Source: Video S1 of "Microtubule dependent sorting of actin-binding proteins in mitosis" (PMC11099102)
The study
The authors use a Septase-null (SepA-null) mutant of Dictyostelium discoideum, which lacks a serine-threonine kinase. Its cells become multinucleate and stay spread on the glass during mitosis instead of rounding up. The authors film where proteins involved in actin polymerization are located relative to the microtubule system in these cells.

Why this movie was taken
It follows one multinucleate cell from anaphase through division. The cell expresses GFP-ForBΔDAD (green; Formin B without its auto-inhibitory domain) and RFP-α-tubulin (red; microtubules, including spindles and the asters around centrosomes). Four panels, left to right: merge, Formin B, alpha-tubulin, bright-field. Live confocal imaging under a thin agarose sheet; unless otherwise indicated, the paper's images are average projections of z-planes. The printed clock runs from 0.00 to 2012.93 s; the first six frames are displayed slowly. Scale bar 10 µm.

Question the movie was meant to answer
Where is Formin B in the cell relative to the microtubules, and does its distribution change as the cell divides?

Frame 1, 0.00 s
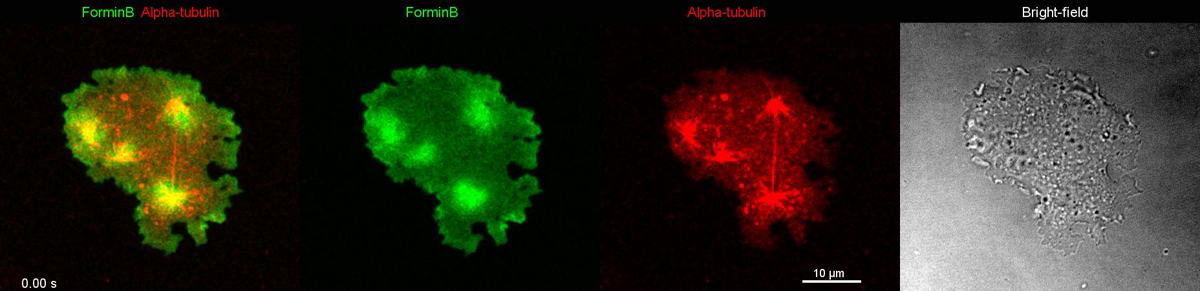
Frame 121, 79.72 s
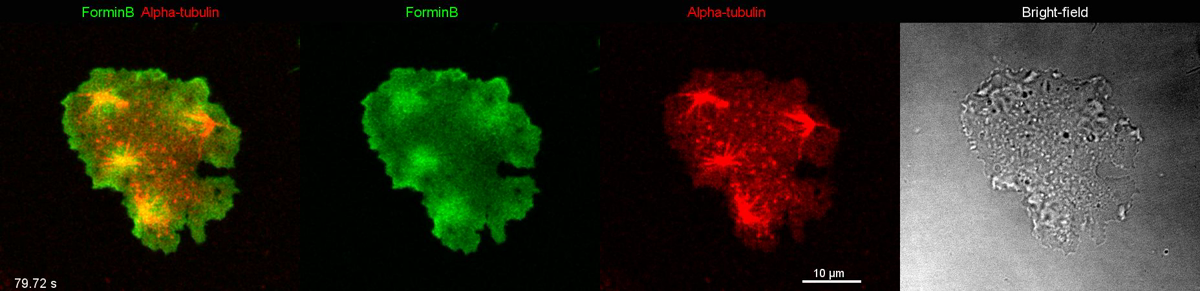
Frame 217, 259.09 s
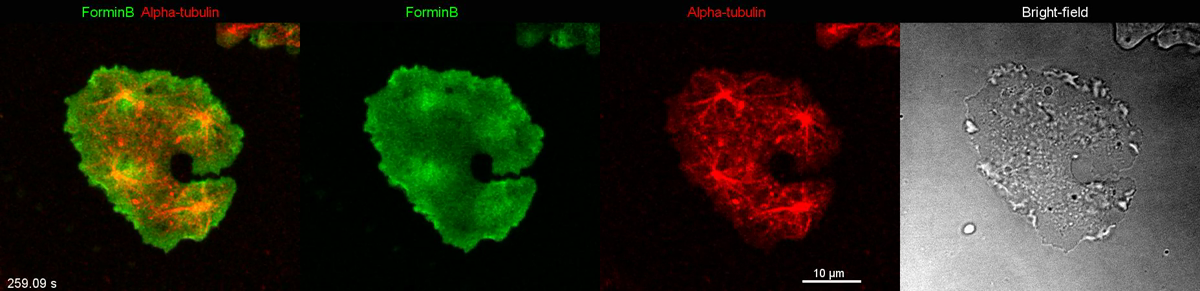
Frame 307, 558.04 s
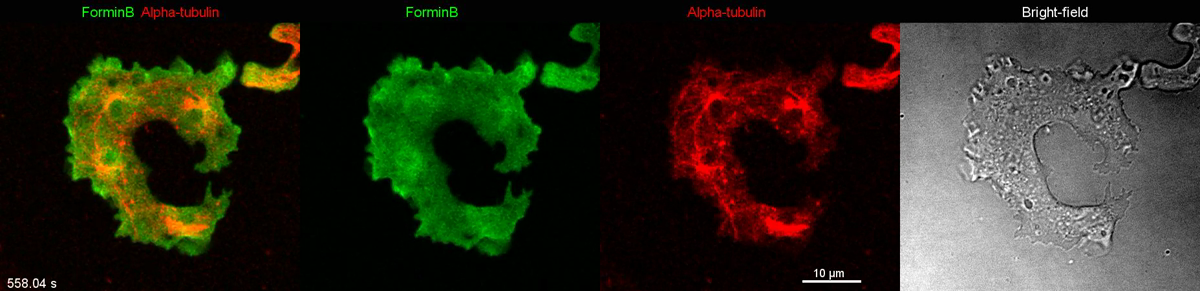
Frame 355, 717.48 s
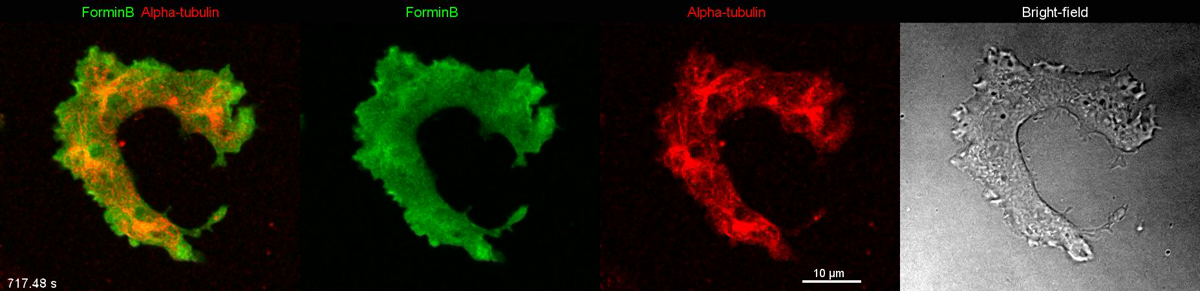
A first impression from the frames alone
Formin B clouds are wider than the microtubule foci, trail moving asters, then re-centre. Seen: in late anaphase each aster sits in a diffuse Formin B cloud wider than its bright microtubule focus. The central spindle between two of the asters is not enriched. As asters move after the spindle disappears, microtubule foci run about 2-2.6 µm ahead of their clouds (around 40-80 s), and the clouds then rejoin them. Inference: a protein bound along microtubules should not lag, so the aster probably defines a zone (cortex or cytoplasm) that recruits active formin over tens of seconds. This is the most direct answer to the movie's question.

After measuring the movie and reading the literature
Formin patches follow moving microtubule asters, already reported
In two dividing multinucleate Dictyostelium cells, broad Formin B patches around microtubule asters trailed the asters in 44 of 47 large moves and mostly caught up within about one frame, a behaviour the source paper already reports and plots.

In these flat, multinucleate cells each centrosome carries a microtubule aster, and in late anaphase each aster sits in a broad Formin B patch. The first reader saw patches wider than the asters, absent from the spindle, and slow to follow. The pixels agree. At time zero all four patches are wider than their foci (half-maximum radius 2.25-3.25 against 1.75-2.25 µm), and green is flat across the one visible spindle. The upper-right patch falls 1.9 and 2.8 µm behind at 60 and 80 s and is within 0.9 µm at 120 s; the upper-left is 2.8 µm behind at 40 s and centred at 60 s. Such large offsets occur in only 3 of 52 aster-frames.

The trailing repeats: 15 of 17 large steps here and 29 of 30 in Video S3, so 44 of 47 in two cells. Video S2 has the patches but could not be tracked. After long moves green was still leaving the old site a frame later in 21 of 22 cases, and still arriving at the new one in 15 of 22.

The delay is about 10-15 s, not tens of seconds. Two things weaken it. The microtubule array itself trails its focus by about 5 s, and in this movie green trails more than the array in only 12 of 17 steps, against 28 of 30 in S3. And the rest is below the 20 s frame interval. The Methods give no stack duration or channel order, Formin B lies below the centrosomes, and my test for longer memory did not discriminate. Acquisition timing is therefore not excluded.

That an aster defines a membrane zone which recruits formin is well supported, mainly by the authors' side views and TIRF. That the lag measures recruitment, or rules out microtubule binding, is untested: there is no free GFP, microtubule removal or faster recording here.

None of this is new in kind. The paper says the Formin B area followed the centrosome, infers a continuously elicited signal, and plots both sets of positions in Figure 3; this movie's own legend directs viewers to these six frames. An earlier paper on the same mutant reports cortexillin-depleted zones moving with asters. What is added is a rough delay in two cells. Simultaneous channels in one ventral plane, filmed faster, would settle it.

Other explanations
(1) Acquisition timing: average of z planes, Formin B ventral, centrosomes higher. The whole Methods, now read, give a 0.15 µm z-step but no stack duration or channel order. FOR: delay is below one frame in both cells; two-frame weight no larger than red's. AGAINST: at 80 s the upper-right cloud is weak at old (120) and new (103) sites, though smear could do this. Not excluded as main source of the delay, about 40%.
(2) Swept-back microtubule array behind its bright focus. FOR: wide red trails 0.5-0.6 µm. AGAINST: green trails 2-3.5 times farther on average, but at Movie 1's bottom aster hardly more (1.04 vs 0.90 µm). Near-certain contributor, roughly 40% of the delay.
(3) Formin B bound along microtubules. AGAINST: no spindle enrichment, membrane TIRF signal. About 5%; lag alone does not exclude it.
(4) Thickness or free volume. AGAINST: steady interior signal (89-94), bright ventral layer; no free GFP shown. About 5%.
(5) Patch dragged bodily. AGAINST: at the upper-left aster the old site dims 231, 182, 96 as the new rises 71, 118, 171. FOR: upper-right cloud passes intermediate positions. About 15%.
(6) Tracking error: one S3 aster mistracked after 276 s, excluded; result unchanged when the green search starts at the red focus. Some remaining S3 jumps follow candidate peaks and were not checked by eye.

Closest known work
Nearest: PMC11099102 (the source, opened and read): same recording, same trailing, same inference. Left as new: only a number for the delay (about 10-15 s, 2 cells) and a red-array control. PMC9016623 (opened, passages): same mutant; cortexillin and myosin II depleted in circular zones around centrosomes; the cortexillin-depleted areas 'changed their position accordingly' when asters moved; mobile actin patches near centrosomes; no Formin B and no delay in the passages read. PMC7349700 (opened, passages): unilateral furrows between aster zones; nothing on formin lag found. MiDASes, ventral aster-controlled actin structures: known here only through the source's discussion; originals not found.

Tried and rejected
Thickness control from dim red pixels: rejected, they change with the aster. Memory longer than one frame, which would exclude acquisition skew: no discrimination. Negative lags: worse than positive in both movies. Handover as a clean two-site swap: holds in 15 of 22 large steps only, because asters often move again. Tracking S2: not attempted. The S3 lag table in a check includes the mistracked aster and is not used.

